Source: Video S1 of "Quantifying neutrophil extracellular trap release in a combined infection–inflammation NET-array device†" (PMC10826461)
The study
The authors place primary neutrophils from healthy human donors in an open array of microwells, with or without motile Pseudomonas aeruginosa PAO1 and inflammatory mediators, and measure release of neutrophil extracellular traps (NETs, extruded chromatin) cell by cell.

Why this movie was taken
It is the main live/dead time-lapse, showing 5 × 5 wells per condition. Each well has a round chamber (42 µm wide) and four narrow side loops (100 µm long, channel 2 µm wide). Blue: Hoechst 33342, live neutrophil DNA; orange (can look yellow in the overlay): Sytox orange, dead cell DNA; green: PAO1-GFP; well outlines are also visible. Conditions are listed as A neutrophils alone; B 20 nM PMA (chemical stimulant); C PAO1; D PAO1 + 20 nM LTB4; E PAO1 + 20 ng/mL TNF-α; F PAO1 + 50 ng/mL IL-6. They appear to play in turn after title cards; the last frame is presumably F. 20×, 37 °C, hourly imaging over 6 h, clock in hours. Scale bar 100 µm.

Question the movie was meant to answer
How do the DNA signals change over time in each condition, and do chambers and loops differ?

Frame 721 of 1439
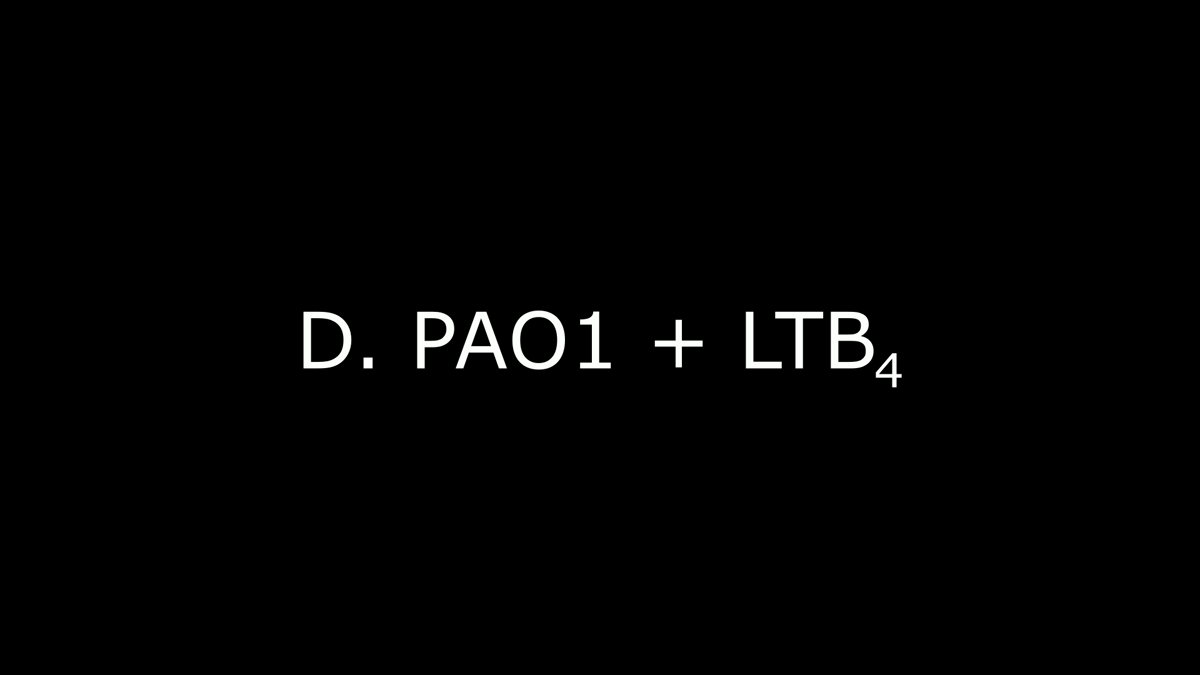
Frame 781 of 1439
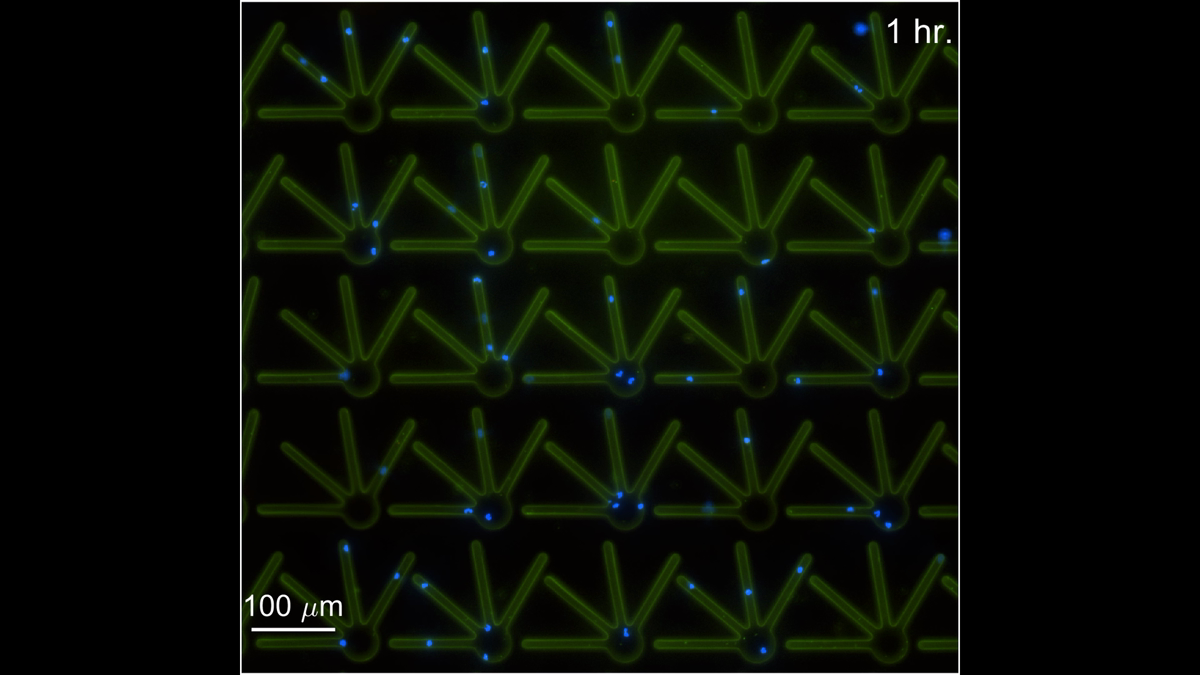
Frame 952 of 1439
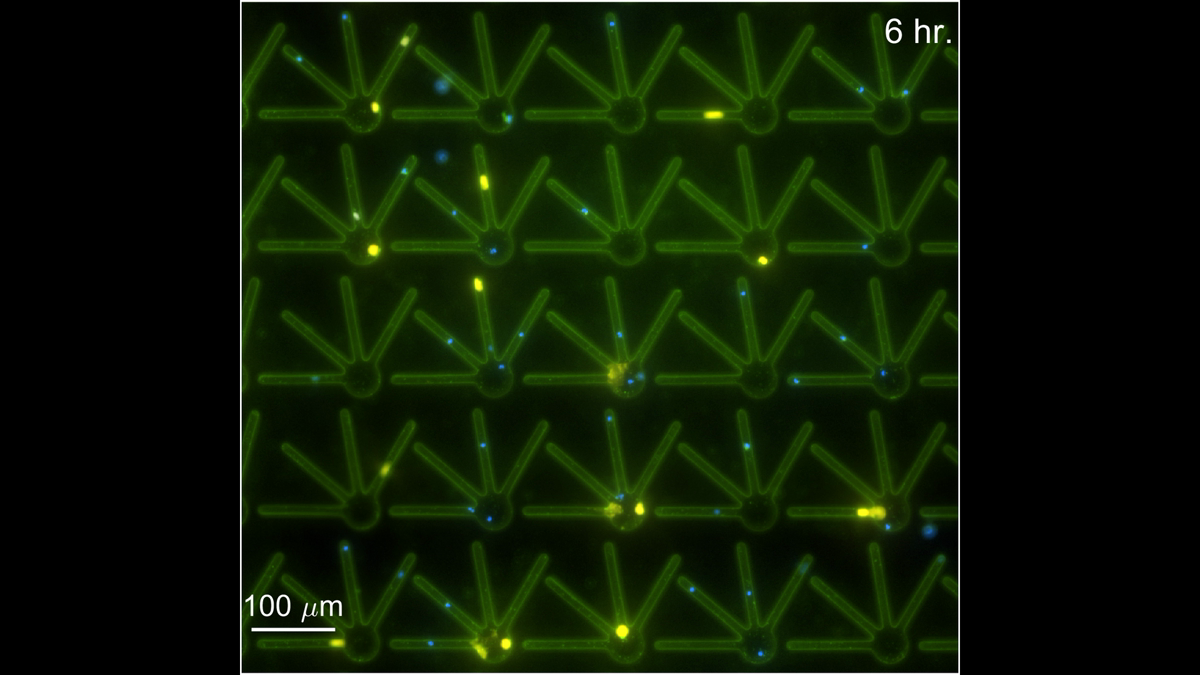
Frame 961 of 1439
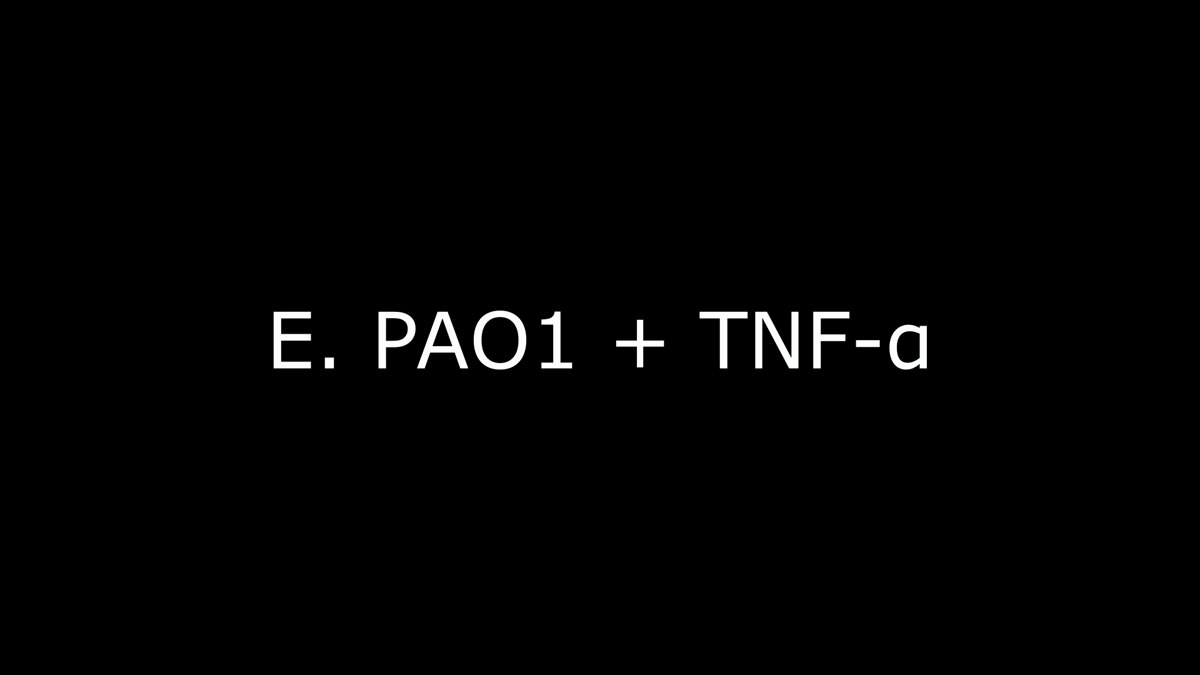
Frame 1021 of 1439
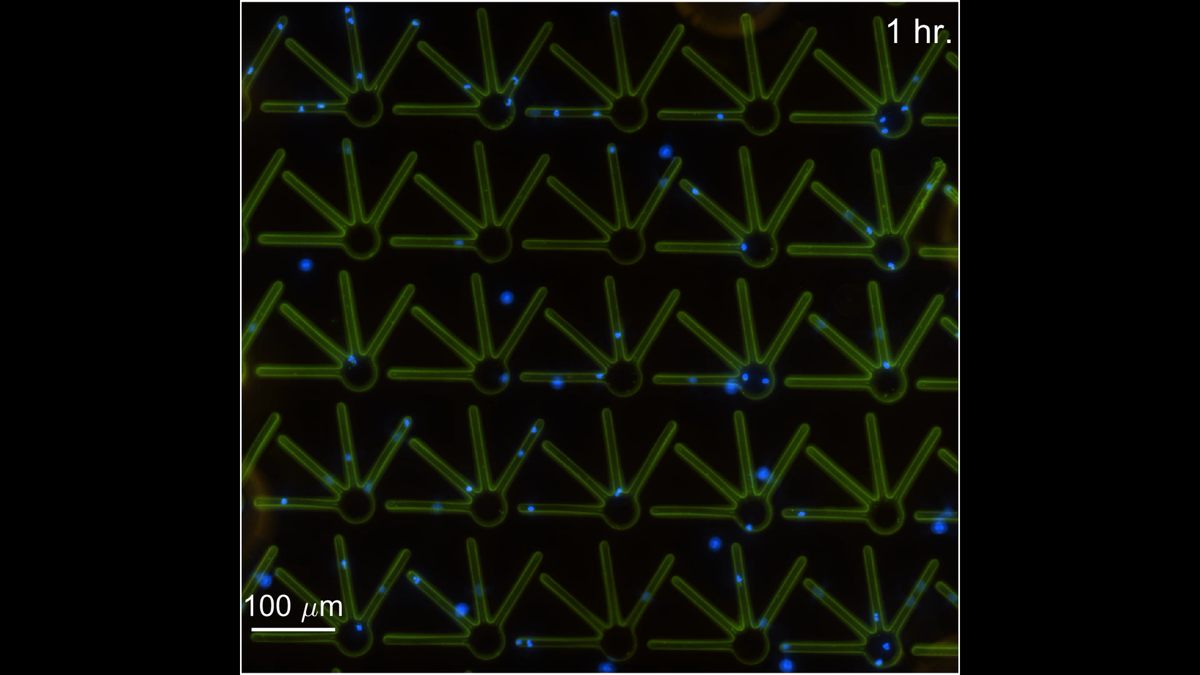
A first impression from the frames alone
A released chromatin cloud turns granular and fades while touching living neighbours. Seen: a cloud about 25 µm across appears between 2 and 3 h, then becomes looser, grainier and dimmer by 6 h, while adjacent nuclei exclude Sytox throughout. Many PMA clouds and rods stay bright over a similar span. Known: P. aeruginosa can secrete DNases that degrade extracellular DNA. Inference: bacteria may be digesting this NET, or loosely tethered chromatin may be dispersing. Survival of the neighbours argues against NET contact being quickly lethal to other neutrophils.

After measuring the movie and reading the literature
Two released DNA clouds fray and fade
In one field of wells holding neutrophils, Pseudomonas bacteria and the signal LTB4, two of two DNA clouds that could be measured cleanly turned grainy and lost about a third or more of their signal in 2-3 hours, more than 13 DNA clouds or rods released without bacteria; the cause was not tested.

A neutrophil in a chamber of the PAO1 + LTB4 field released a DNA cloud between 2 and 3 h. By 6 h it was a paler, grainy patch, while two other nuclei in the chamber still excluded Sytox. The observation is real, but it rests on four hourly images; the other frames are repeats.

What would settle the cause is missing. There is no DNase-deficient strain, no PMA with bacteria, no fixed-DNA bleaching control and no second movie. The one comparison available across conditions, every unsaturated object in bacterial wells against PMA, shows no difference. The remaining claim is therefore narrow and was made after that result.

PMA wells, without bacteria, give DNA clouds of similar age. They fade too: 13 objects keep 71-89% of their Sytox after 3 h, with little change in texture. The target keeps 59% and nearly doubles its fine contrast. A second cloud in the field keeps 66% after 2 h. These 2 of 2 cleanly measured clouds lie outside the PMA range in both loss and grain, whatever fraction of green is subtracted. A third, near clipping, is drawn into a narrow remnant with strands. Widening the aperture recovers little of the target.

Several measurements pull the other way. At 1 h the target is no different from PMA. A cruder box measure puts its loss level with the faintest PMA rod, although grain separates them. A PAO1-alone cloud fades beyond PMA only if green is subtracted. IL-6 clouds keep about 82-88%, and two other objects in bacterial wells brighten. Bacteria alone therefore do not predict fading.

What is seen is loss and fraying; how it happens is untested. Bacterial enzymes, stirring by bacteria or neutrophils, and nuclease in the 1% autologous serum remain possible, and a stronger light dose in this field cannot be excluded. A DNase is not favoured by a study that found little such activity from P. aeruginosa, though without cations. A PAO1 protease that strips NET proteins is another candidate.

The neighbour claim does not generalise. Across the three LTB4 wells with clouds, 3 of 5 chamber neighbours survive to 6 h, and contact cannot be established in widefield.

The paper measures area at first detection and plots cumulative release; it does not discuss NET decay. Hourly Sytox loss from chromatin meshes under nuclease or serum is published. This is a plausible but thinly sampled case of known NET degradation.

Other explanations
Shares overlap; none is tested directly.
1. Bleaching alone (about 0.2). FOR: every PMA object fades. AGAINST: D3 and D4 fall below all 13, and grain rises. Exposure per condition is not stated, so a stronger dose in D is not excluded.
2. Spreading or defocus with DNA conserved (about 0.1). AGAINST: loss persists to 28 um and radius hardly changes in D3. FOR: D4 recovers to 0.78 at 28 um, near the PMA aperture values (0.80-0.98 at 2 h), but a dead neighbour contaminates it. Dispersal into the rest of the well below detection is not excluded.
3. Mechanical disruption by motile bacteria or moving neutrophils (about 0.25). FOR: D5 deforms into strands. Hourly sampling cannot separate it from digestion.
4. Serum nuclease (about 0.15): buffer has 1% autologous serum and Ca/Mg; serum degrades NETs in vitro. AGAINST: PMA wells, apparently in the same buffer, show less loss; but PMA NETs may be less accessible.
5. Dye displacement, for example by pyocyanin (about 0.1; abstract only). Predicts even dimming, not grain.
6. Grain from GFP bleed-through. The grain size depends on unmixing (D3 ratio 1.25 with none, 1.90 nominal, 2.17 strongest), but it exceeds PMA in each case.

NEIGHBOUR SURVIVAL: by 6 h, 3 of 5 chamber neighbours of the three D clouds are Sytox-negative (2 of 2 at D3, 1 of 2 at D4, 0 of 1 at D5); the deaths come 2-3 h after the cloud. This neither shows NET harm nor excludes it, since bacteria may kill.

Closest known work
NEAREST OPENED: PMC9959986 (passages): hourly time-lapse of DNA-histone meshes losing Sytox under DNase or serum; NETs also degraded, by endpoint. Same: gradual loss of stained chromatin. Differs: synthetic meshes, no bacteria. What is left as new is only a description of individual NETs fading and fraying in wells with live PAO1 (2 clouds measured cleanly).
PMC8044376 (passages opened): PAO1 protease AprA degrades NET proteins (CitH3, histones, MPO). Same organism and cell type; differs in target, and in the passages read no single cloud is followed.
PMC4295883 (passages opened): little if any DNase activity from P. aeruginosa with PMA-treated neutrophils, in cation-free HBSS. Counts against the DNase idea; the present buffer has Ca/Mg.
PMC5113990 (passages opened): PAO1 motility drives NET release, measured by bulk Sytox; no single-cloud decay in the passages.
Abstract only: PMC10002918 (NET degradation review), PMC10980821 (secondary NETosis in nanowells), PMC4919084 (bacterial DNases against plant traps).

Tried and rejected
The pooled PAO1-against-PMA test was negative for integrated signal, peak and grain; narrowing to loose chamber clouds was done after seeing this, so it is post hoc. Two objects in that pool brighten with time. An E-field object (y594 x383) falls to 0.69 with grain up about 1.3-fold but is not a chamber cloud. F_l is low at 1 h with nominal unmixing (0.82 against 0.85-0.96) but not with none (1.02), so it is not counted. Compact bright nuclei were rejected as bleaching controls because they are clipped. Automated detection omitted D5 and C5 (edge or clipping filters). The aperture on PMA cloud B 113,378 was contaminated by later deaths. My first-draft statement that C5 fades beyond PMA is narrowed: it depends on unmixing. 'Many PMA clouds stay bright' is only relative.

